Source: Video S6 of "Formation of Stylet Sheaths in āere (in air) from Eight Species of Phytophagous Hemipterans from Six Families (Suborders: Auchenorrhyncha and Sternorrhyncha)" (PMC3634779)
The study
These insects feed through a bundle of needle-like mouthparts (stylets). In plants, saliva hardens around the stylets into a tube, the stylet sheath. The authors cage different species in "mock feeding chambers": Petri dishes sealed with one thin membrane, with no plant or diet, only air beyond it. They examine what the insects do at the membrane and what is left on it.

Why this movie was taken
It is the example for the pyriform scale, Protopulvinaria pyriformis, collected from Confederate jasmine; no genetic modification or fluorescent marker is described. It is an edited sequence, not one continuous recording: title card; stereomicroscope images of the dorsal side (insect on a leaf) and ventral side (insect caged in a chamber); stereomicroscope video of a single scale at clear kitchen plastic wrap; a scanning electron micrograph of material from the filmed insect; closing credits. The electron micrograph has a printed 50 µm scale; playback speed and elapsed time are not stated.

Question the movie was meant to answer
Does a scale insect deposit sheath material when its stylets pass through a membrane into air, and if so, how and in what shape?

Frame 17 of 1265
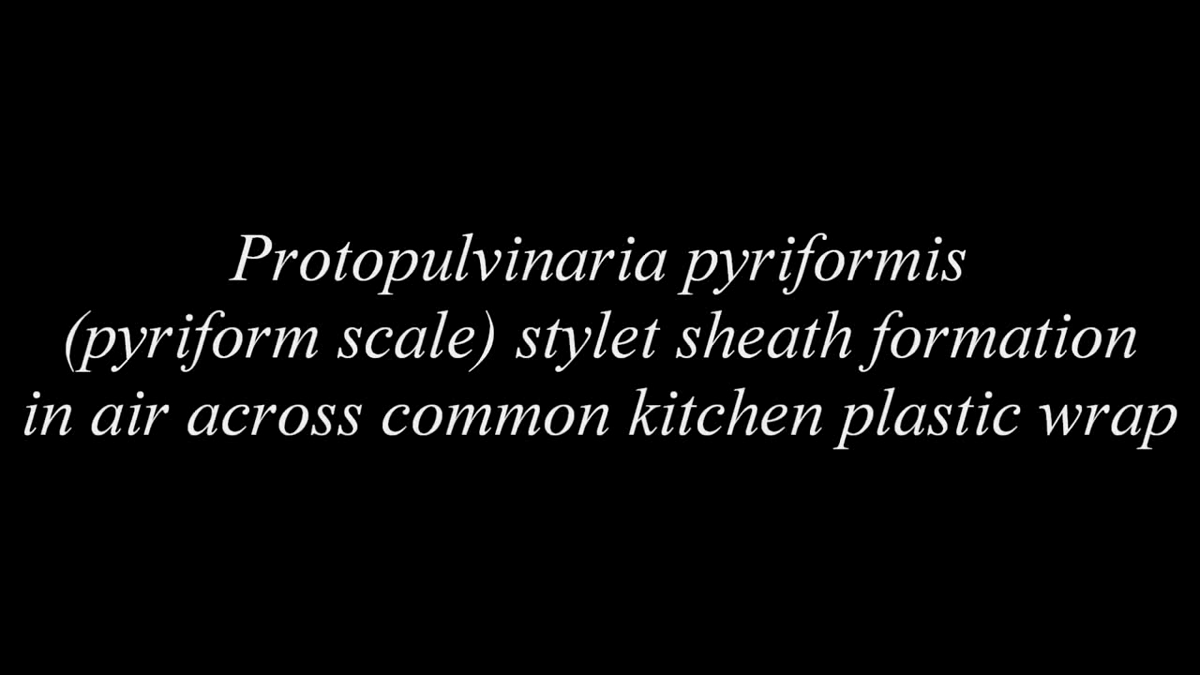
The pyriform scale is a soft scale insect that feeds by threading a flexible bundle of four stylets into its host. In hemipterans generally, two outer mandibular stylets flank two maxillary stylets, which interlock to form separate food and salivary canals. A short labium guides the bundle, and scale insects can hold stylets much longer than the labium looped inside the body. Salivary glands supply both watery saliva and a gelling saliva, which leaves near the stylet tips and sets around them as a sheath. In plants, that sheath is thought to brace the stylets, seal the puncture and limit leakage or defence responses. Work in aphids suggests that sheath proteins harden by oxidation, through disulfide cross-links.

The membrane experiment removes plant cells, sap and surrounding tissue, so any sheath beyond the plastic must come from the insect's own saliva and stylet movements. Air would still supply oxygen for cross-linking. The key observations will be whether saliva emerges in pulses or continuously, whether it sets at the tip, and how stylet movement shapes it.

For now the insect's state is unknown: this title card announces sheath formation in air across plastic wrap, but shows no animal, stylets or saliva, so that claim remains to be tested against the footage.

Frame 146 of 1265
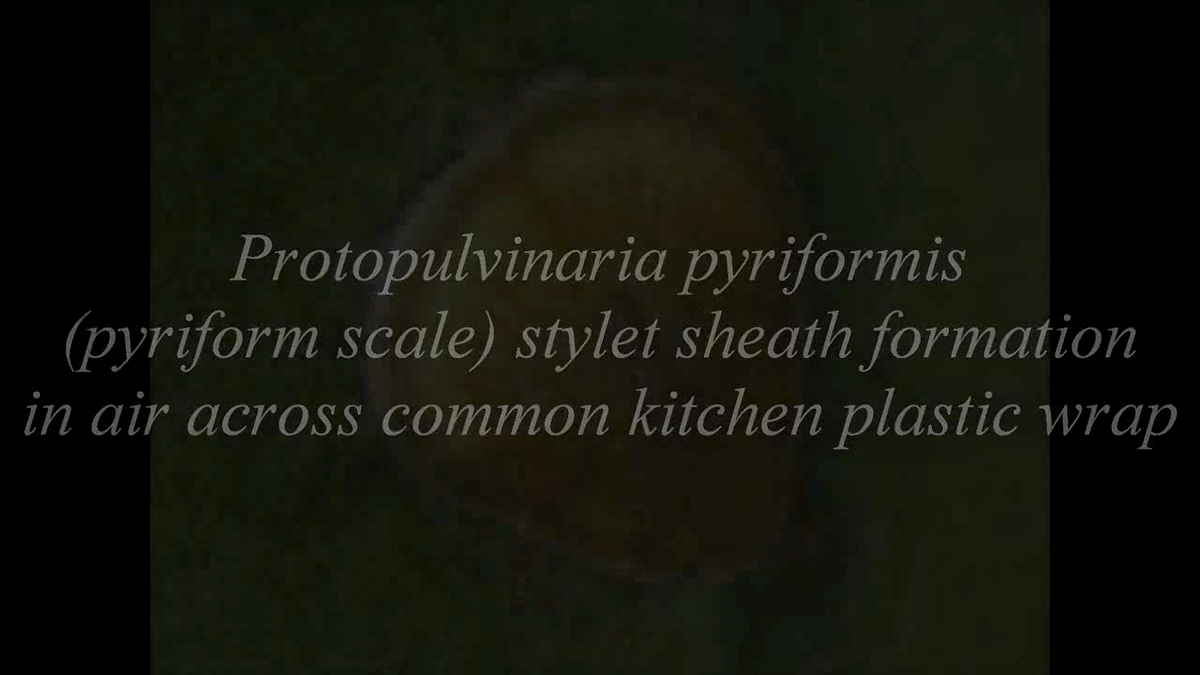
The scale now appears for the first time, dorsal side up on a leaf, as a broad, flattened, roughly pear-shaped body pressed against the surface. The brightening is a cross-fade into a still view, so it records no behaviour.

This body plan suits a nearly sedentary sap feeder. In soft scales generally, the dorsal cuticle forms a low shield over the legs, labium and stylet insertion site, limiting water loss and exposure while the insect feeds in one place for long periods. The faint pale rim along part of the body margin could be wax, perhaps the edge of an egg sac if this is a mature female, but the dim image cannot separate that from an edge highlight.

Because the mouthparts lie underneath, this view cannot show whether the stylets are inserted or saliva is flowing. Testing for a sheath will require the ventral side against a clear membrane.

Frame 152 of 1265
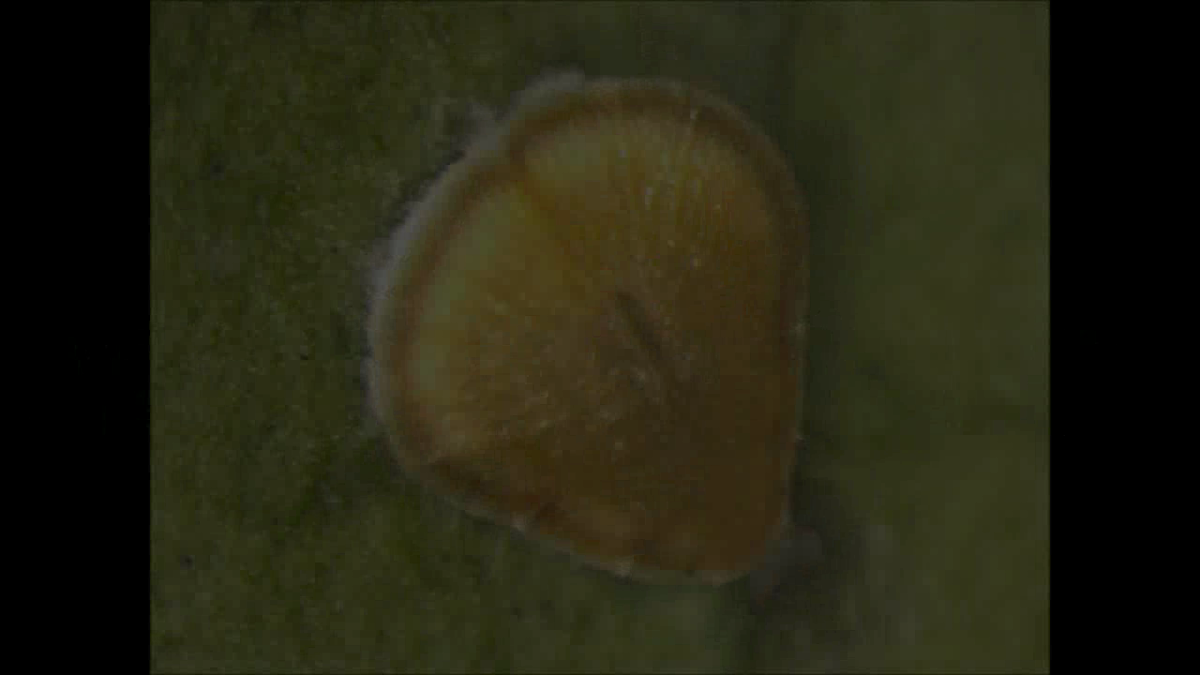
The scale itself does not change. This is still a brief still image, now clear enough to read the anatomy of a probably mature female. Fluffy pale material gathers along the broad end and flank, which favours wax over the edge highlight I considered earlier. In this species, egg-laying females secrete a white waxy ovisac that shows around the hind margin, so that is the likely source, though no eggs are visible.

A crease runs inward from a notch in the broad margin toward a dark, elongated central mark. These are probably the anal cleft and anal plates, which would make the narrower end the head. In soft scales, the plates open to eject honeydew, the sugary surplus of a phloem diet, so a deep cleft gives waste an exit through the dorsal shield while the mouthparts stay beneath. Neither excretion nor feeding is shown, and the sheath question remains open.

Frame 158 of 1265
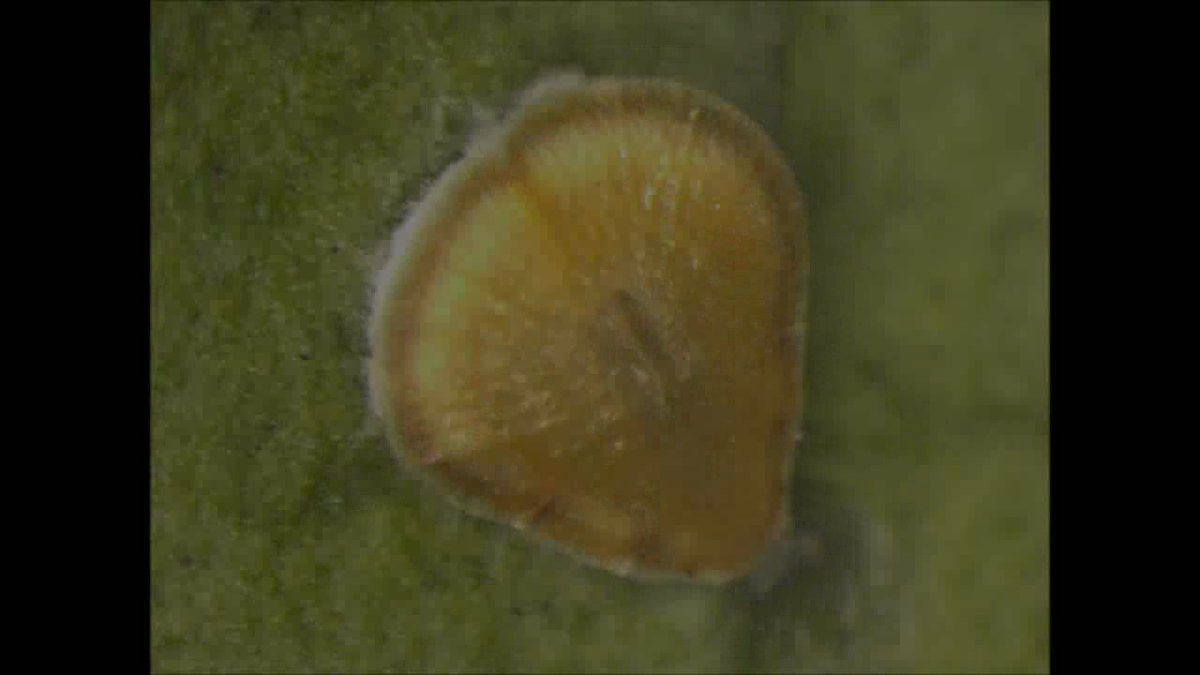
The scale shows no activity here. Its outline, cleft and wax fringe keep the same positions while the still picture goes on brightening, insect and leaf together, so the more vivid body is not a physiological colour change.

The clearer view does strengthen the earlier reading of the anatomy. The marginal notch, the crease and the elongated central mark lie along one line toward the narrower end, as expected if the anal cleft leads to anal plates set well forward on the back. The fluffy material flanks the notch, fitting wax at the hind margin, probably from an ovisac. Fine lines radiate across the thin outer dorsum, which may be cuticular texture or internal structure showing through.

The low body margin sits close to the leaf, hiding the labium and stylets, so this remains a portrait of the animal in its natural setting and offers no evidence yet about sheath saliva.

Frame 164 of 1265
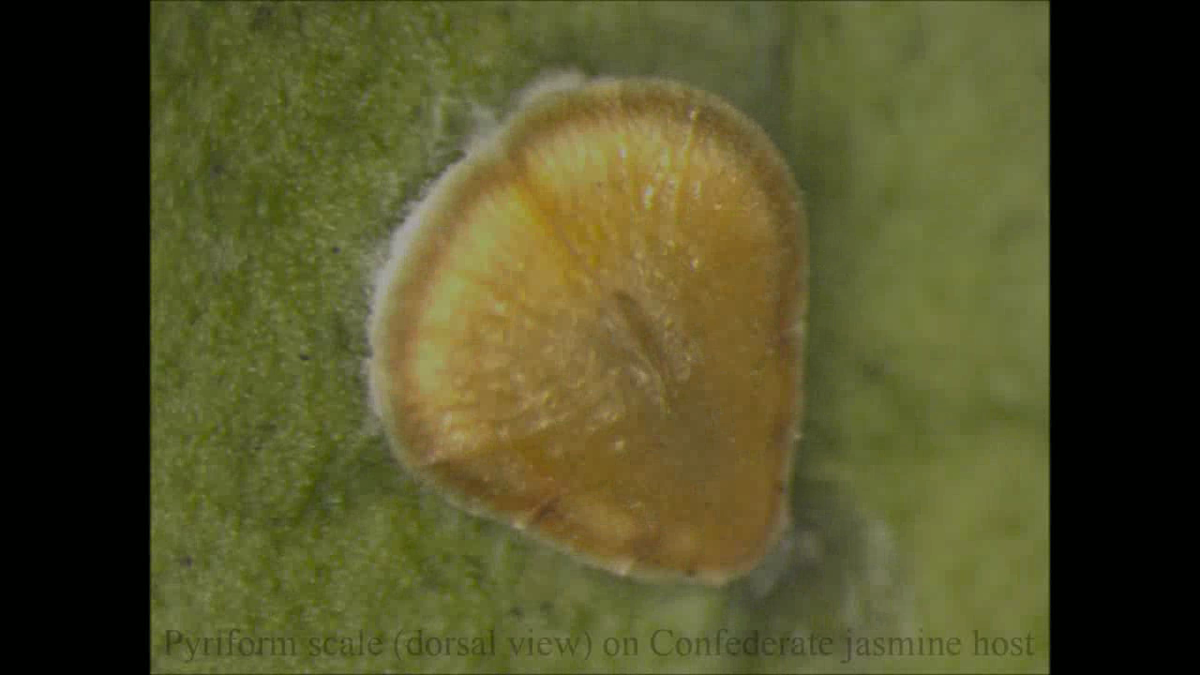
The scale still does nothing visible; the picture is still brightening evenly, and a faint caption confirms that this is the dorsal side on the Confederate jasmine host.

The clearer margin offers one more anatomical clue. Small nicks or creases interrupt both flanks toward the narrower end, at roughly matching positions either side of the body axis. They are probably stigmatic clefts. In soft scales generally, two pairs of these clefts lead to wax-lined grooves that carry air to the thoracic spiracles underneath, so an insect pressed flat on a leaf can still breathe. If so, they support the narrower end as the head and thorax, though simple folds in the margin remain possible.

The leaf beside one flank changes to a paler, smoother, out-of-focus zone, perhaps a major vein. Settling there would put phloem within stylet reach, but neither a vein nor feeding is established. Sheath saliva still cannot be judged from above.

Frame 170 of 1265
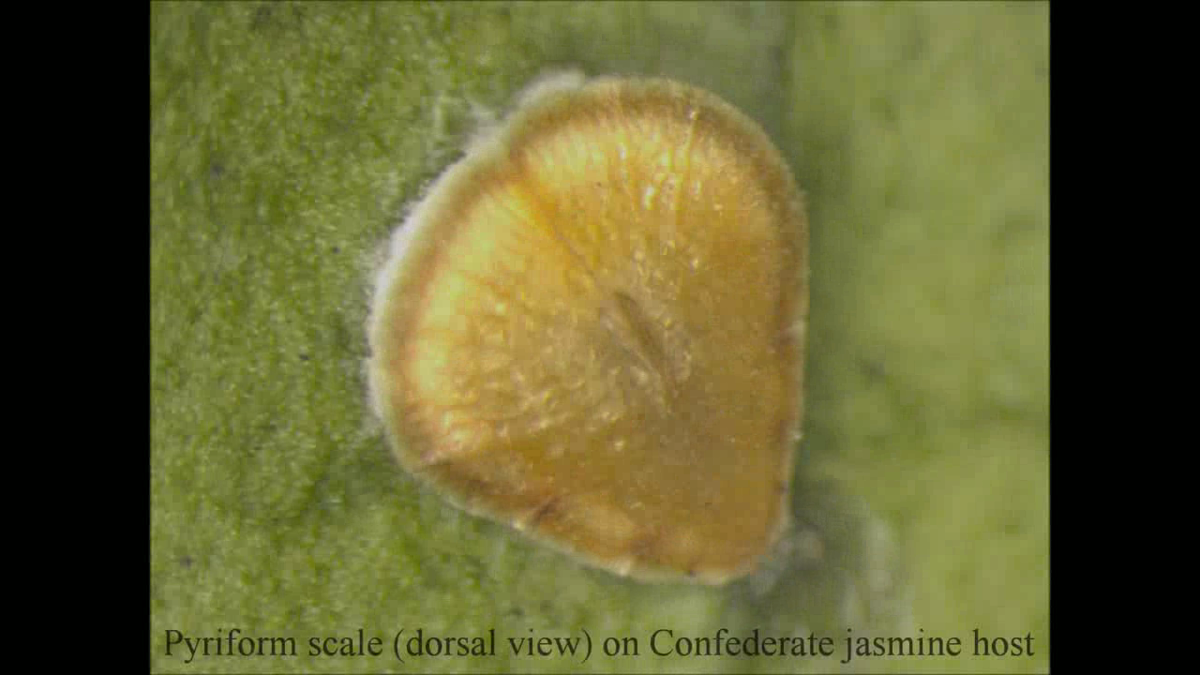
The scale remains inactive. Its margin, cleft and wax fringe hold position while the still picture keeps brightening, so this interval says nothing about feeding or secretion.

The elongated central mark now looks like narrow, paired folds lying close together along the body axis, which fits closed anal plates. No honeydew droplet sits over them, but soft scales generally excrete at intervals, so one still image cannot tell whether this female is feeding.

The hind dorsum is paler than the head end, in a band just inside the wax-fringed margin. White ovisac wax beneath thin cuticle could be reflecting light back through it, which would suit a female sheltering eggs under her body. Uneven lighting or a thinner body margin could produce the same contrast. The mouthparts are still hidden, so sheath formation remains untested.

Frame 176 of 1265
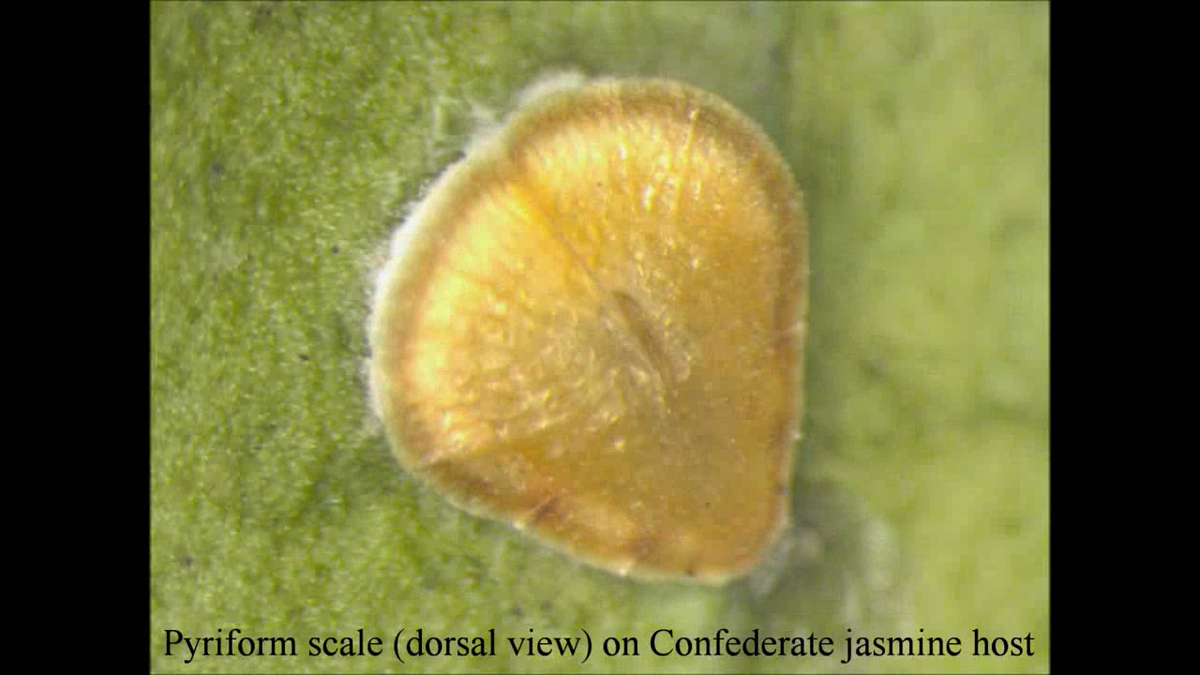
The scale does nothing visible over this interval. The anal plates stay closed, no honeydew appears, and the wax fringe neither spreads nor thickens. Insect and leaf brighten in step as the still nears full brightness, so the paler hind dorsum is not new wax or a change in the body.

The fine radial lines remain confined mainly to the outer hind dorsum and fade toward the anal plates. That pattern would fit thin, translucent cuticle near the margin and thicker body contents toward the middle, though surface ridging could look the same. Whether eggs or wax lie beneath cannot be settled from above.

The labium and stylets are still hidden under the body, so nothing here bears on sheath saliva.

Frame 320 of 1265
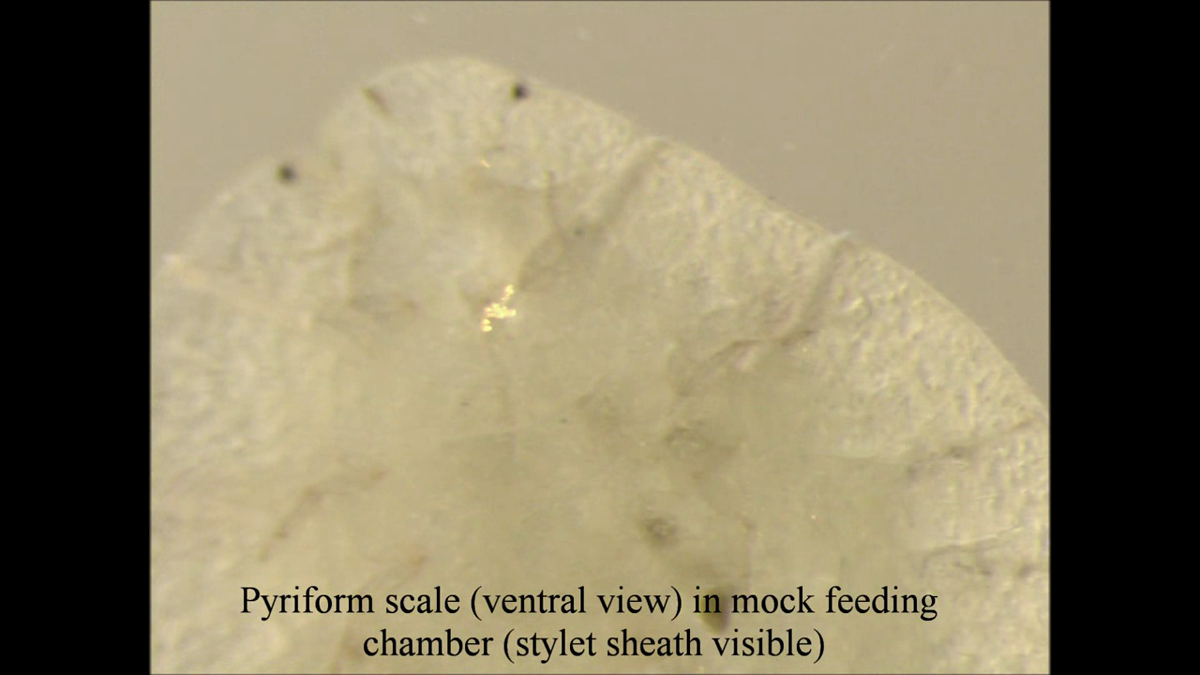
The scale now shows its underside through the membrane, and it has probably already secreted sheath saliva. A compact, branching cluster of shiny beads lies near the midline between the front appendages, where a soft scale's labium and stylets emerge. The caption says a sheath is visible, and this cluster is the best candidate, although wax or glints from the plastic could look similar. If it is sheath, its lumpy form suggests that gelling saliva set in separate portions while the stylets changed direction. No deposition is seen, because the movie has simply dissolved from the leaf portrait to this view.

Two dark spots at the narrow margin are probably simple eyes, which supports the earlier reading of that end as the head. Two grooves run inward from one flank, as stigmatic furrows do toward the spiracles, so the flank nicks are more likely breathing channels than chance folds. Thin, jointed shapes nearby are probably the small legs and antennae of this nearly sedentary feeder.

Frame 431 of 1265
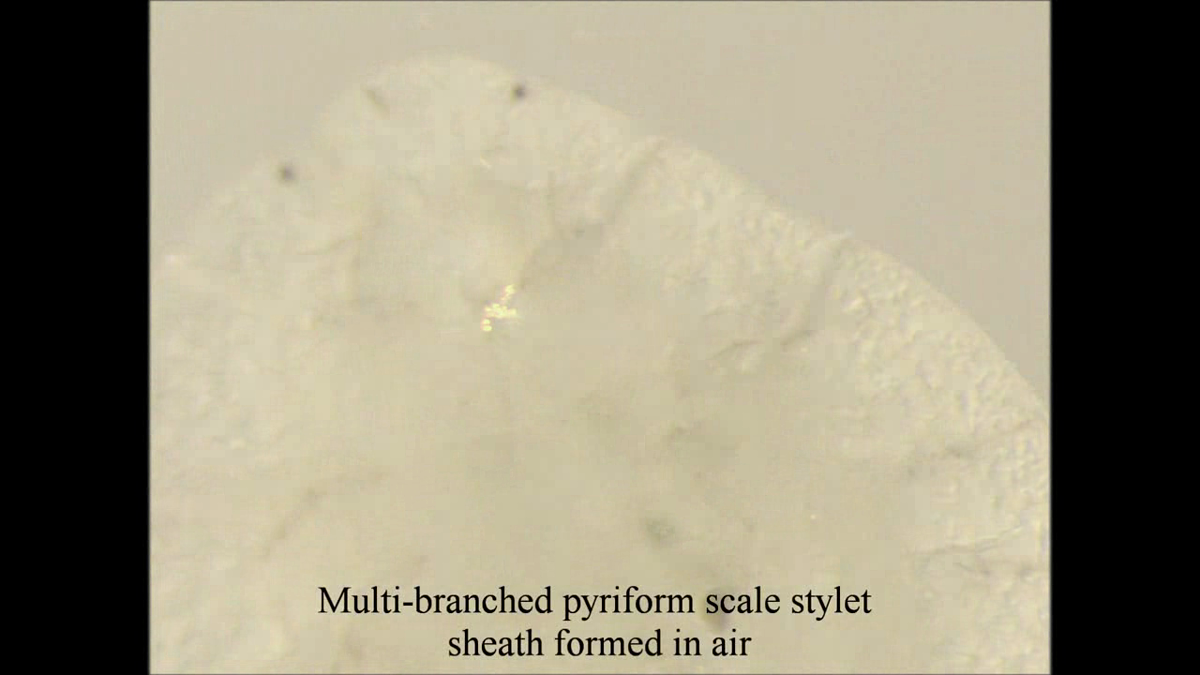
The scale and its deposit show no change: the bead cluster between the front appendages keeps its form and position, and the legs and antennae stay still. This is a held still image that then begins to fade toward the next view, so the paling of the body is not physiological, and the stillness cannot show whether saliva was flowing.

The new caption names a multi-branched sheath formed in air, which strengthens the reading of the cluster as sheath rather than wax or glints, although it may refer mainly to the incoming view. Branching would be expected if the stylets partly withdraw and advance again on a new heading, with gelling saliva setting along each path. In plants, branched sheaths generally record repeated probing for a suitable feeding site. With only air here, the insect may be searching without finding a cue to stop, but that is a guess until stylet movement is seen.

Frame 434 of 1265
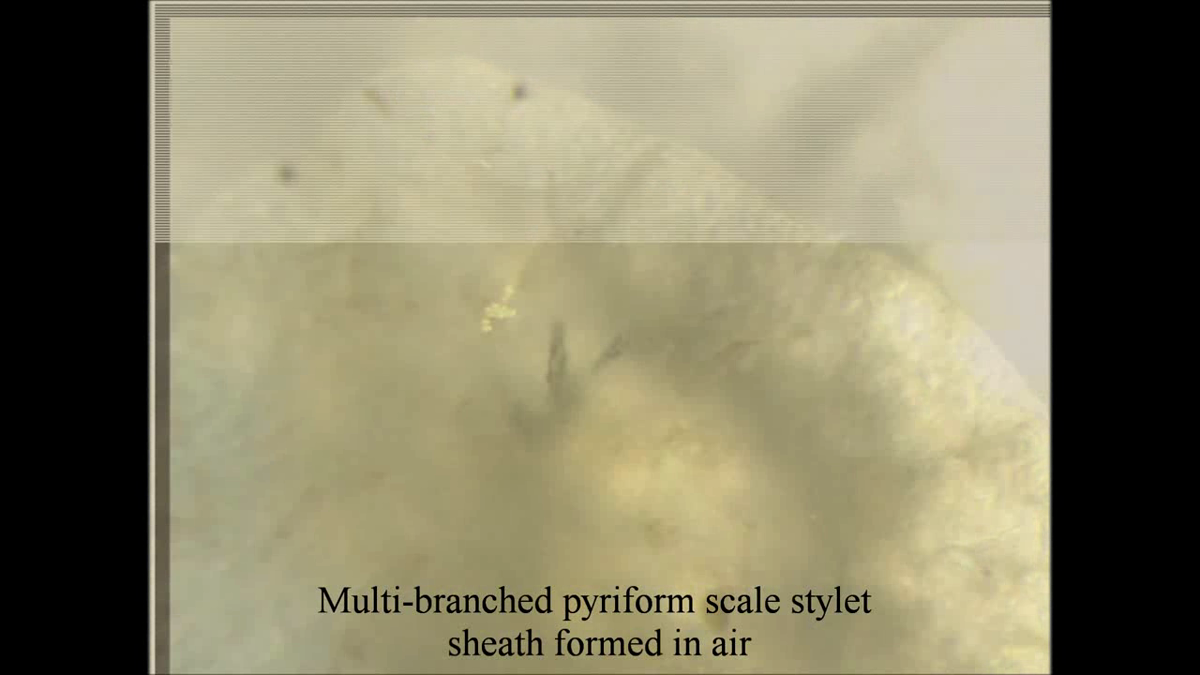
The scale has not secreted anything new here. The movie is dissolving from the held ventral still into the live view at the membrane, so two pictures of the animal overlap, and the mottled dark and pale patches now crossing the body come from the incoming view.

That view brings in two narrow, dark, rough-edged structures that converge near the ventral midline. They may be branches of the sheath named in the caption, seen closer up. Separate arms meeting near a common base would fit stylets advancing along more than one path from one membrane puncture. Stylets, mouthpart cuticle or appendages remain possible while the images are mixed.

The bead cluster keeps its form as it fades with the old still, so the dark arms did not grow from it. Their sudden appearance gives no rate of saliva release or hardening.

